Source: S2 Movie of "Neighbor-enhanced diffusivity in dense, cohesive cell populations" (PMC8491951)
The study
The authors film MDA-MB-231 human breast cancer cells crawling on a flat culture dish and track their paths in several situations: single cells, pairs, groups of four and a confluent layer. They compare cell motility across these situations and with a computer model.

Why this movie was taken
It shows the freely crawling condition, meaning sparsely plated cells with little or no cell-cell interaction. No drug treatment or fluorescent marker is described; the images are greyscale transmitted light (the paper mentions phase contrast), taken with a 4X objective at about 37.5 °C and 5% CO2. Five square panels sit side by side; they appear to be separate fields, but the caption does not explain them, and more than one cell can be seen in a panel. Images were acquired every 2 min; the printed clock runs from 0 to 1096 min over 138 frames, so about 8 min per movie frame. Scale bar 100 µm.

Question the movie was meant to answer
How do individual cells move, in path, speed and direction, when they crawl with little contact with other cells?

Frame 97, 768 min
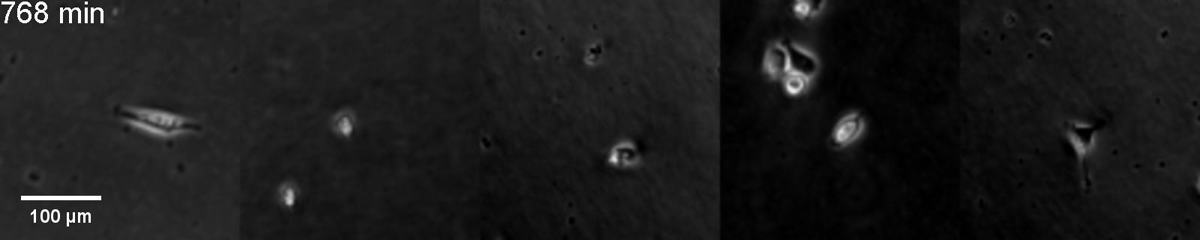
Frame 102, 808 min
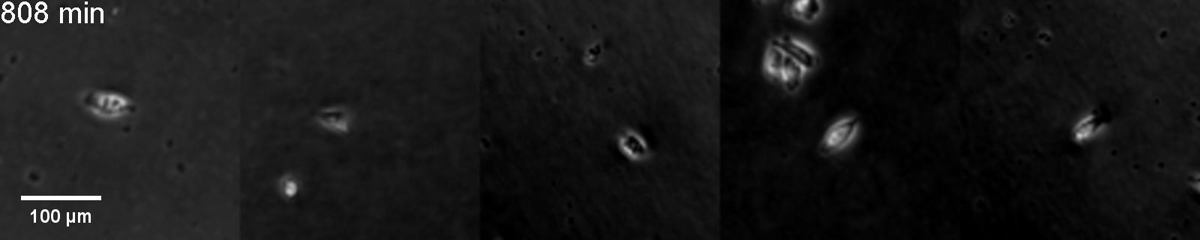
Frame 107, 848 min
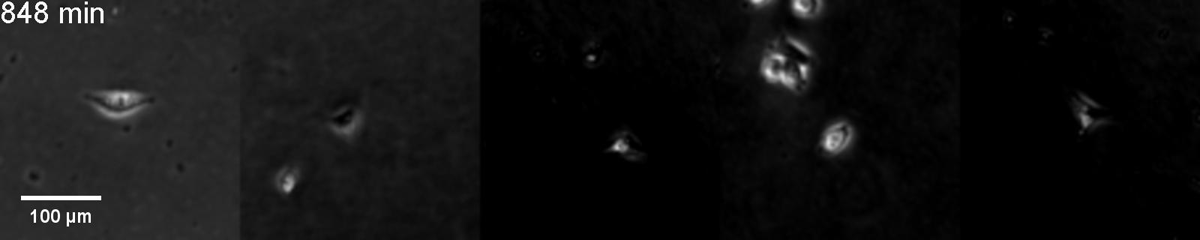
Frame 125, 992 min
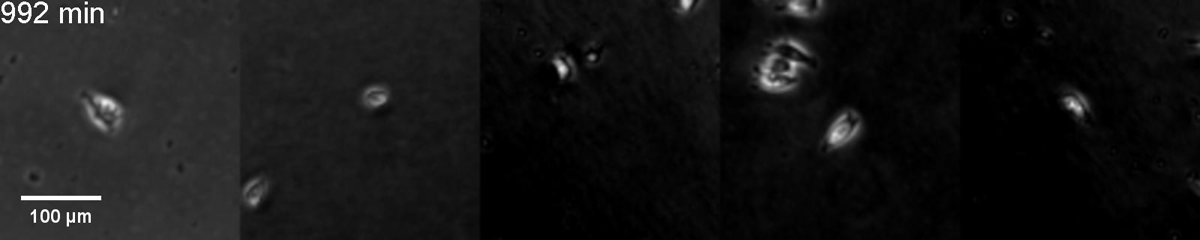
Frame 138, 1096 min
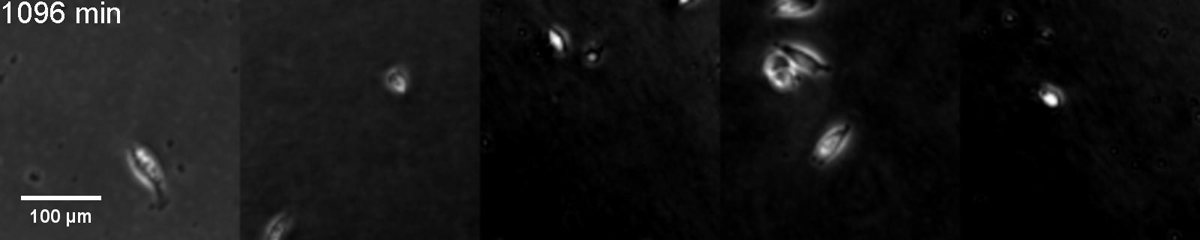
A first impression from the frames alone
A speck fixed for over 14 h seems to vanish after the crawling cell touches it. The dark speck holds its place from 0 to 872 min and serves as a drift reference. At about 904 min the cell's lower edge overlaps it. I no longer make it out at 968-992 min. At 1096 min the cell has left and the site looks empty, while the specks to its right and left remain. The cell may have pulled the particle off the dish, carried it on its surface or engulfed it. Cultured cells are known to clear or phagocytose surface particles, as in colloidal-gold track assays. If real, crawling cells remodel the surface they sense, and nearby specks are not fully neutral references. Passive detachment or concealment by the phase halo is possible.

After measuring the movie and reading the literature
A crawling cancer cell seems to clear specks
Two clear specks that had sat still on the dish for over 9 and 15 hours disappeared while one crawling breast cancer cell lay over them, and the eleven other clear specks in that field stayed, which fits the well-known habit of these cells of clearing particles from their path.

What could not be tested comes first. The movie has 8 min steps, no particle label and no cell-free dish, and the paper's other movies have no usable background. How the specks leave, and whether the cell causes it, is therefore inferred, from one cell in one field.

The observation holds. The first reader's speck stays fixed until frame 111 or later, is last seen at frame 114 (904 min) as the cell rolls over it, and is absent in the 3 frames when its site is open again: contrast 0.068, 0.013 and 0.018, each below the 95th percentile of empty dish (0.074-0.076). The first of these is close to the limit. A second speck, missed by the first reader, is a cleaner case. It is seen in 30 of 30 frames, lies under the same cell between frames 72 and 89, and is then above the limit in only 1 of 46 open frames.

Of the clear specks, 2 of 2 that the cell image passed over were lost and 0 of 11 others were lost. Two faint specks blur this. One lay under the cell for 24 frames and is not clearly gone; the other was only crossed by the cell's edge and fades into noise. With them the count is 2 of 3 against 1 of 12, and the odds weaken from 0.013 to 0.08, chosen after the fact. I also correct my earlier count: two neighbouring specks, and the first speck before frame 115, were approached by the cell's edge but never lay inside its image. A possible loss in panel 5 is undecided.

Removal by the cell is the best explanation, about 75%. Chance detachment, about 15%, stays open because loose debris drifts through early. Concealment and display change fit poorly, as neighbouring specks stay visible throughout. Engulfment is not shown: the cell's dark tips look like carried specks, and the slight shift before the loss may be a halo effect.

The paper does not mention this (the last part of one reply file was not read). It is nonetheless the principle of the phagokinetic track assay, and MDA-MB-231 cells are already reported to clear latex beads (PMC2195451) and colloidal gold (PMC6834317), with firmly bound beads resisting removal. Bead ingestion is reported in glioblastoma cells (PMC1079802), and a size limit near 5 um in aggregates (PMC5691206).

The useful lesson is small: specks in a cell's path are unsafe drift references. The vanishing is real; the likely biology is known.

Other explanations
1. Passive detachment that happened to fall under the cell: about 15%. For: loose debris drifts through in frames 4-17; only two clear losses. Against: 0 of 11 clear non-overrun specks lost.
2. Concealment by cell or halo: about 3%. Against: S1 site open in 46 frames and empty in 45 of them at the 95% level. For S0 only 3 open frames, all below the limit.
3. Focus or display change: about 2%. Against: nearby A and B stay above the limit in 41/41 and 49/49 frames.
4. Movement by flow or stirring caused by the cell without binding: about 5%. Not separable at 8 min.
The material itself (dust, cell debris, vesicles) is unknown; re-absorption of the cell's own products would be one form of removal by the cell.

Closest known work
Nearest: PMC2195451 (opened at passages). Same: MDA-MB-231 cells clear 340 nm latex beads from fibronectin-coated plates, leaving long wide tracks; firmly bound beads cannot be removed. Differs: dense engineered beads and end-point tracks, against stray debris in time-lapse here.
PMC6834317 (opened): MDA-MB-231 clear colloidal gold; end-point.
PMC1079802 (opened): glioblastoma cells ingest 1 um beads; cites Albrecht-Buehler 1977 (not opened).
PMC5691206 (opened): cell aggregates clear microparticles; those above about 5 um are not internalised.
PMC10431708 (opened): cancer cells engulf fibroblast-deposited tracks; MDA-MB-231 used in assays.
What is left as new: only that this happens to stray specks in this movie.

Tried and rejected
- A check 'covered frames' as a contact count: withdrawn, because its mask included the dark specks and shaded background. Replaced by a check.
- My earlier statement that A, B and S0 survived real contact: narrowed to edge approach.
- Following the removed specks: dark cell tips (frames 82-83, 116) cannot be told from a carried speck.
- Panel 3 (80,95), panel 5 (155,152) and (117,123) as contact survivors: visible late on, but contact was edge, dark lamella or halo and the background shaded, so neither counted for nor against.
- Panel 5 (118,194) as a third loss: undecided.
- Transient-spot scan: early drifting debris, an edge object and cell tips.

